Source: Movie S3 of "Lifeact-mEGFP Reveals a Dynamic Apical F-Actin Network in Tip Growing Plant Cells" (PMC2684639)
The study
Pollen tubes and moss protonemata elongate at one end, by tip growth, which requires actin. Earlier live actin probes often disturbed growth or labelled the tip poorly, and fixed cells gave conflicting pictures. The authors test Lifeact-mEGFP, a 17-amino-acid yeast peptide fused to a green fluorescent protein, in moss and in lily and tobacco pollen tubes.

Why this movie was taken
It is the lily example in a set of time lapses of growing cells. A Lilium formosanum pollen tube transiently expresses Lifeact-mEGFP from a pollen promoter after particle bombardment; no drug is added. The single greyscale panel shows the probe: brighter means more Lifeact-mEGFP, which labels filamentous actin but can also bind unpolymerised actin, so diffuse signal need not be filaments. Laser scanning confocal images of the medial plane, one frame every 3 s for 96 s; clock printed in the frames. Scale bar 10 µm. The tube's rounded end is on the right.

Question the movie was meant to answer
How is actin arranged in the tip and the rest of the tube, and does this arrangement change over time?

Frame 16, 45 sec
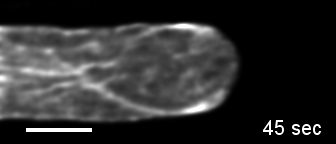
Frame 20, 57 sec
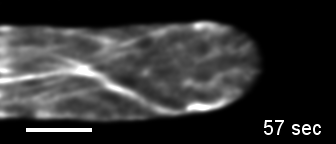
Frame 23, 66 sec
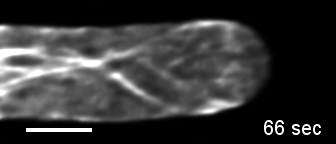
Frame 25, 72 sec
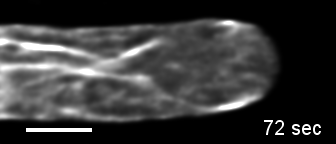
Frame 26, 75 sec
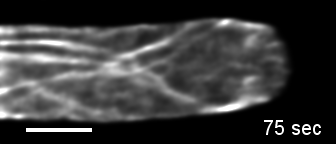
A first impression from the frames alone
The cable node pauses, then starts moving forward before the tip speeds up. Seen: by rough hand measurement, the convergence stays within about 1 µm of the same place on the wall from 39 to 63 s, while the apex advances about 5-6 µm. It then moves forward about 2.5 µm from 63 to 69 s, while the apex gains well under 1 µm. The fastest growth phase begins only after 69-72 s. By 84 s the node has moved roughly 9 µm and the apex about 7 µm, so the node has caught up. My notes treated its shifts as rearranged crossings and did not compare their timing with growth. Inference: the core array may advance in steps, and an advance may come before a growth burst, for example by moving the turning point of streaming and vesicle supply nearer the tip. There is only one cycle, and the node is a crossing point that can shift without any filament moving.

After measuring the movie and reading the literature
Actin crossing's "lead" rests on a doubtful clock
In one lily pollen tube the crossing of actin cables did shift forward once while the tip was growing slowly, but the spurt said to follow it is doubtful, because the paper's own figure appears to show images missing between those movie frames, and the crossing is made by different cables over time.

Missing tests come first: there is no second growing lily tube, volume view or flow marker, the figure could be matched to the movie only by eye, and axial stage drift was not tested. Everything below is one event in one tube.

A lily pollen tube grows in slow and fast phases, while thick actin cables in its core meet behind the clear zone and fan out to the cortex. The first reader saw this meeting point pause, then step forward before the tip sped up, and suggested that the core array leads growth.

The displacements partly hold. The tip gains 5.8 µm from 39 to 63 s but only 0.6 µm from 63 to 69 s, while an automatic fork tracker moves 2.8 µm forward. That step is no larger than the tracker's spread and is lost again at 72 s. Before 54 s there is no stable node. The rear edge of the clear zone creeps throughout. The two measures disagree on who leads: the edge correlates with tip speed when 2-3 frames early, the fork when 1-4 frames late. With about two cycles, a lead over the next burst is also a lag behind the last.

The clock is also doubtful. At frame 24 the frame difference jumps and shank correlation drops from 0.63 to 0.34. Figure 3C shows the same tube at labelled 6 s steps. All four panels match no movie frame by eye and fit between frames 24-25, 25-26, 26-27 and 27-28. They cover 4.3 µm at 14 µm/min; the movie covers as much at 29 µm/min. I infer that images were left out there while the printed time kept adding 3 s.

Against this, no panel covers frames 28-30, where the tip still steps 1.21 and 2.09 µm and shank correlation recovers to 0.57, so a real late spurt is possible. Tip-region correlation barely changes at frame 24. A speed-up from 5.5 to about 15 µm/min survives correction, though it does not exceed the earlier 18.7.

The node is not one object from 63 to 84 s: an arm detaches, the X is lost at 78 s, and other cables cross at 81-84 s. Window correlation does allow some bodily forward movement at 63-72 s. The cause is untested.

The paper reports remodelled core filaments and a funnel, without timing. Lily oscillation, with actin processes preceding the growth maximum, is already described (PMC6092427). A true lead is about 6% likely. The useful product is a caution against taking speeds from this movie's clock after about 69 s.

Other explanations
(1) Real node lead over growth. For: +2.8 against +0.6 µm at 63-69 s; clear-zone edge early by 2-3 frames; a speed-up survives correction. Against: 1 event, step no larger than tracker spread, falls back at 72 s, fork tracker gives the opposite lag. About 6%. (2) Core array catches up late after the previous burst (apex fast 51-60 s, rear edge fast 63-75 s): fits the same data as a lead; with about two slow-fast cycles they cannot be told apart. About 35%, compatible with the best explanation. (3) Focus change bringing other cables into the plane: cannot be excluded in one plane; would lower shank correlation but not create figure images lying between frames. About 25% as a contributor. (4) Movie clock right and figure label wrong (acquisition really every 1.5 s): would make the spurt real; conflicts with the 3 s legend. About 12%. (5) Figure panels are other processing or another plane of the movie frames, not intermediate times: cable layouts differ too much by eye, but no pixel test was possible. About 8%. (6) Stage drift: wall moves only 1-2 px vertically; axial drift untested, but it would move node and apex together. Under 5%.

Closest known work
Nearest opened: PMC6092427 (passages): lily tubes oscillate, wavelength 6.3 ± 1.7 µm, period 39.1 ± 17.6 s, slow and fast phases; it states that processes associated with actin polymerisation and secretion precede the elongation maximum, citing Lovy-Wheeler et al. 2006 (not opened). Same: slow-fast growth with actin processes ahead. Different: no core cable node in the passages seen. PMC2684639 (source, opened): same tube, funnel and remodelled core filaments, no timing. PMC7744591 (passages): review of apical and subapical actin; no core stepping in the passages seen. PMC5371762 (abstract only): in L. formosanum alkaline band and secretion lead growth, calcium follows. PMC6321563 (listing only): review of actin bundles. Left as new: only the comparison of a core crossing with growth, which is not established here. The 6 searches cover open papers' titles and abstracts only.

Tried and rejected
Brightness and step-detection trackers jump before 39 s, where there is no clear node. Window cross-correlation gave forward shifts of 4-12 px per frame for the steps between frames 22 and 25 in both core windows, which is compatible with bodily forward movement and so counts against pure cable substitution there; from frame 26 on the core windows hit the search limits or correlated poorly. Axial wall-drift test failed with a script error. Pixel comparison of figure and movie impossible; match is by eye and hand-read coordinates. The last three frames were left out of the speeds because the tube reaches the frame edge.

